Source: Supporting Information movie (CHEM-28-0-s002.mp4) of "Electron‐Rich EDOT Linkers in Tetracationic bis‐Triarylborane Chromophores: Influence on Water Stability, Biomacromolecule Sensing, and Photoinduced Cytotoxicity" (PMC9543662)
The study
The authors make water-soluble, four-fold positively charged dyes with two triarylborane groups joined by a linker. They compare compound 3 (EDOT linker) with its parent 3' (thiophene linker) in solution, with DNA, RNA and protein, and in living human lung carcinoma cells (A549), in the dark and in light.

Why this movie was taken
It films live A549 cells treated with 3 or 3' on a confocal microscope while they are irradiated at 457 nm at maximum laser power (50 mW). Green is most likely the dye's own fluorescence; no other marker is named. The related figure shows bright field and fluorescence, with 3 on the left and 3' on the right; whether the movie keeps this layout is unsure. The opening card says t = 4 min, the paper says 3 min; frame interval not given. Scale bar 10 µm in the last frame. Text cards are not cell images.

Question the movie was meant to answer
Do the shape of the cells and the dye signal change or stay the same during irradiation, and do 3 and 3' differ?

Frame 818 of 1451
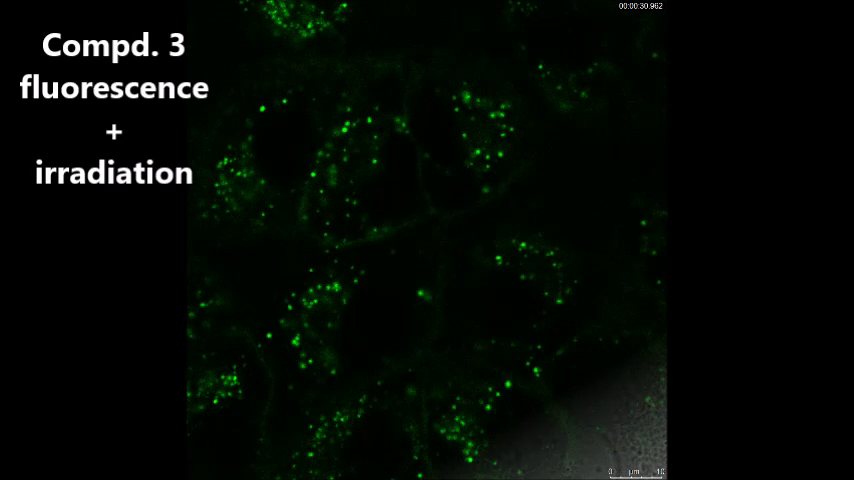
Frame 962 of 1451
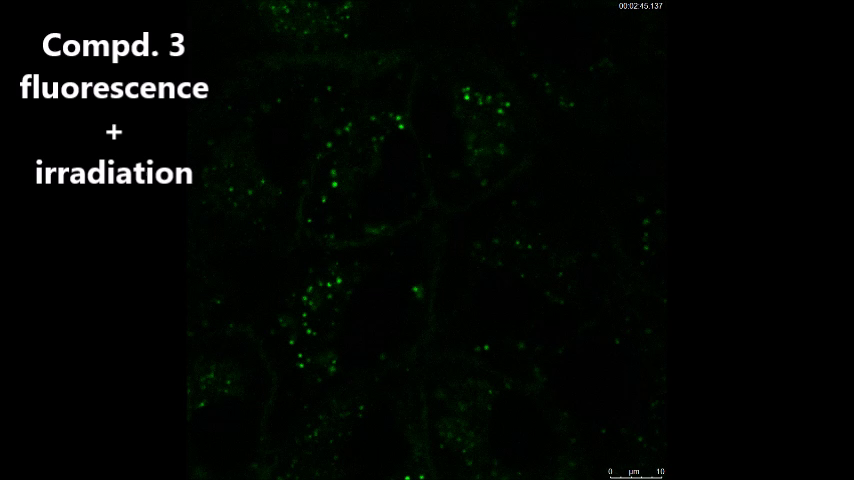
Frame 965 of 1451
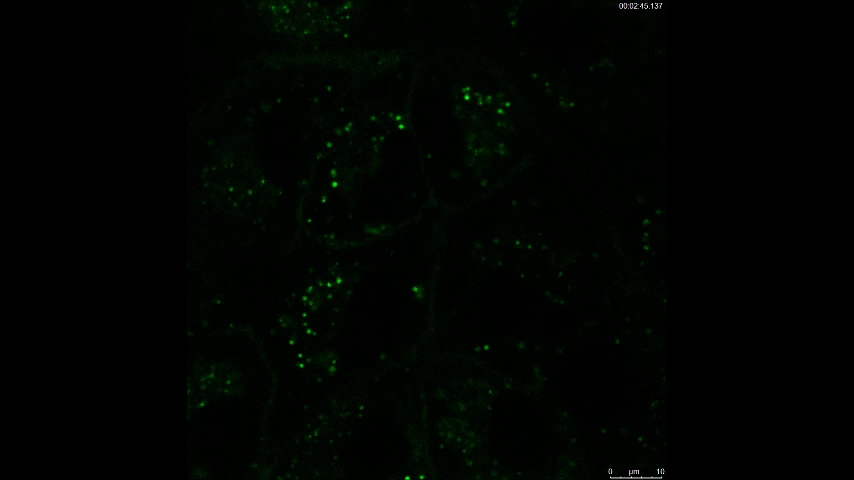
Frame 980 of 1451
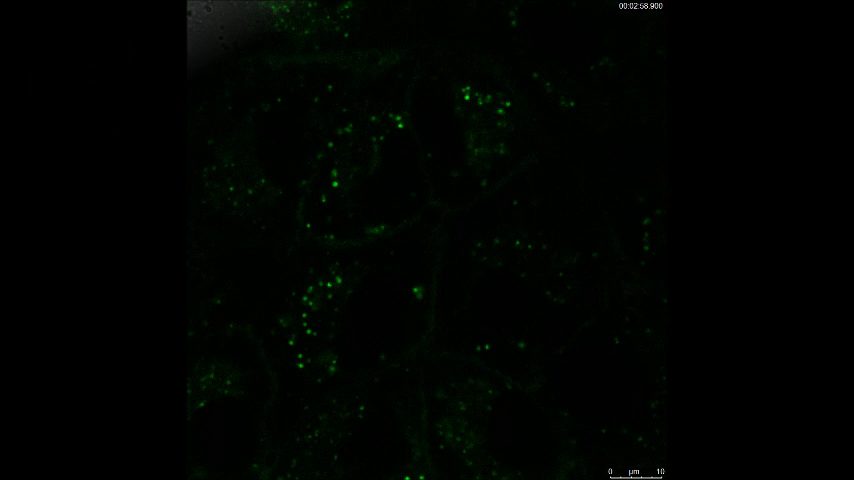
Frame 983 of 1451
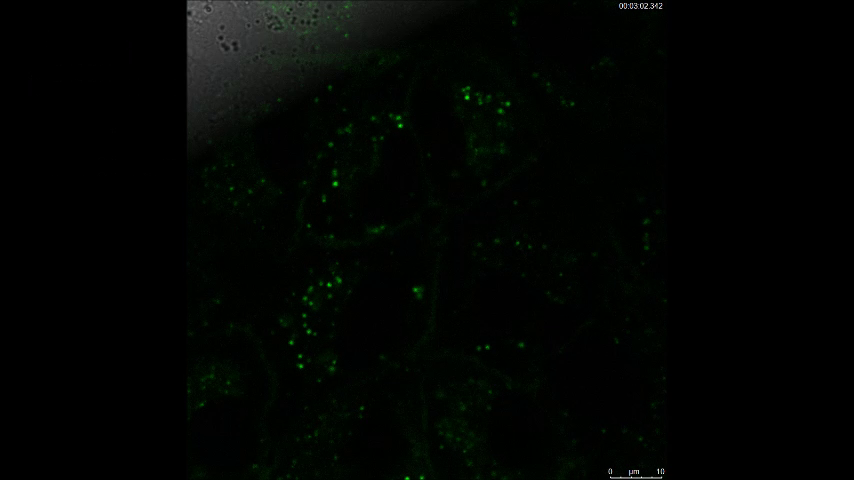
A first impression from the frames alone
Dye fading has a lag and then speeds up, unlike simple bleaching, and the speed-up falls near the start of cell injury with both dyes. Seen: 3' spots hold to 0:27, lose about a quarter by 0:54 and about 60% by 1:22, then level off near a third. Compound 3 spots keep about 90% at 1:36, then fall to about 55% by 2:17 and 35% by 2:45. First blebs come at about 1:02 (3') and 2:07 (3). Known: first-order bleaching under constant light is fastest at the start. Inference: the lag may be an antioxidant or oxygen-limited phase, dequenching of packed dye that hides early bleaching, or a threshold at which vesicles become permeable or change pH. The shared order in both dyes would make fading a readout of injury rather than only of photons. Swelling could also lift vesicles out of focus, and clipped bright spots would fake a lag.

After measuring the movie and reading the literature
Vesicle dye holds, then fades faster under light
In one field of lung cancer cells per dye, lit by a strong blue laser, half to two thirds of the dye-filled vesicles hold their brightness and then fade faster, whereas most patches of dye away from vesicles do not speed up; the cause of the vesicle delay is untested.

The tests that would settle the cause (fixed cells, oxygen or antioxidants, lifetime, z-stacks, unclipped raw data) cannot be run on this movie. What follows is about timing only, in one field per dye.

Simple bleaching removes a fixed share of signal per second, so it is fastest at the start. The bright perinuclear spots do not do this. With 3' they hold to about 30 s, then fall: median 0.87 at 45 s, 0.56 at 62 s, 0.33 at 82 s. With 3, whose first half minute is hidden by a wipe, the fall steepens gradually: 0.85 at 79 s, 0.51 at 120 s, 0.22 at 162 s. The reader's later values for 3 were too high.

It is not universal. A speed-up of at least 1.5x occurs in 86 of 172 spots (3) and 140 of 212 (3'). Clipping can fake it when strong, but 98 of 119 and 89 of 111 unsaturated spots still prefer a lagged curve, against none of 150 in an unclipped synthetic fade.

Dye far from spots, in the same images, speeds up in only 7 of 42 and 10 of 36 blocks. A laser ramp or focus change should have touched both. This control has limits: many single blocks also fit a lagged curve (15 of 42; 17 of 36), and with 3' dye nearer the spots speeds up in 15 of 30. So the lag is stronger in vesicles, not proved exclusive to them.

A light-driven change of the vesicle would fit, and about 30% of spots brighten before falling. But few falls are abrupt, no dye puff appears, brightness does not predict delay, and lysosome overlap is low. A protective oxygen or antioxidant phase fits nearly as well.

The link to injury is only loose. In each field the speed-up comes before clear blebs: about 40 s against 48-62 s for 3', and from about 77 s against about 130 s for 3. Among four cells of 3 read by eye, the first to fade (89 s) was the last to bleb (about 3:02), and the last to fade (165 s) blebbed at 2:42. Fading is therefore not shown to read out injury.

The paper says 'some bleaching' and shows three time points. A sister paper reports bleaching alongside blebbing, and delayed loss from lit endosomes and lysosomes is known. I rate this a modest new case of a known kind.

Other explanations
1) Antioxidant or oxygen-limited phase inside vesicles, then ordinary bleaching. For: lag stronger in spots; singlet oxygen yield 0.6 for 3'. Against: nothing direct; untestable here. About 30%.
2) Detector or display clipping. For: spots reach 255 and strong synthetic clipping fakes a lag; raw data not available. Against: unsaturated spots show it (98 of 119, 89 of 111 prefer the logistic). About 15%.
3) Focus change or vesicles moving out of plane. For: swelling, no z-stack, some late spots lost. Against: cell-edge lines stay sharp, far diffuse dye has no matching step. About 8%; may add to late loss.
4) Laser ramp. Against: far diffuse dye falls at a near-constant mean rate from the start. About 2%; less firmly excluded for 3'.

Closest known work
Nearest: PMC8518794 (opened, passages). Same: related cationic bis-triarylborane dyes, A549, blebbing within 2 min under a confocal light source while emission bleaches in 30 s to 1 min; lysosome main site. Differs: no lag or spot-versus-diffuse comparison in the passages read; its bleaching figures in the supplement were not seen.
PMC4685267 (opened, passages): endosomal FAM signal rises and then drops within seconds after light, pH rise before escape. Differs: light pulse, separate cargo dye, abrupt drop.
PMC10459729 (opened, passages): acridine orange lysosomes intact at 0 s, leaking at 40-120 s of blue light. Differs: green rise in cytosol, not seen here.
PMC6271172 (opened, passages): non-exponential bleaching models, self-quenching and oxygen as causes.
PMC7793540, PMC6222364 (opened, passages): background only.
Left as new: the counted lag of the vesicle pool against the far pool of these two dyes, one field each.

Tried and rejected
Automated bright-field onset per cell: with 3 nearly every cell crossed at 99-105 s because the reference images were repeats; discarded, blebs read by eye, unblinded. Event alignment for a dye puff: 4 and 20 spots, none. Brightness vs delay: none. The field mean for 3 is almost a straight line and hides the lag. First diffuse masks held spot blur; replaced by distance masks. My earlier statement that diffuse dye is first-order is withdrawn: block fits are mixed for 3 and never favour the exponential for 3'. Rank-test p values treat spots and blocks as independent, which they are not, so I do not lean on them.

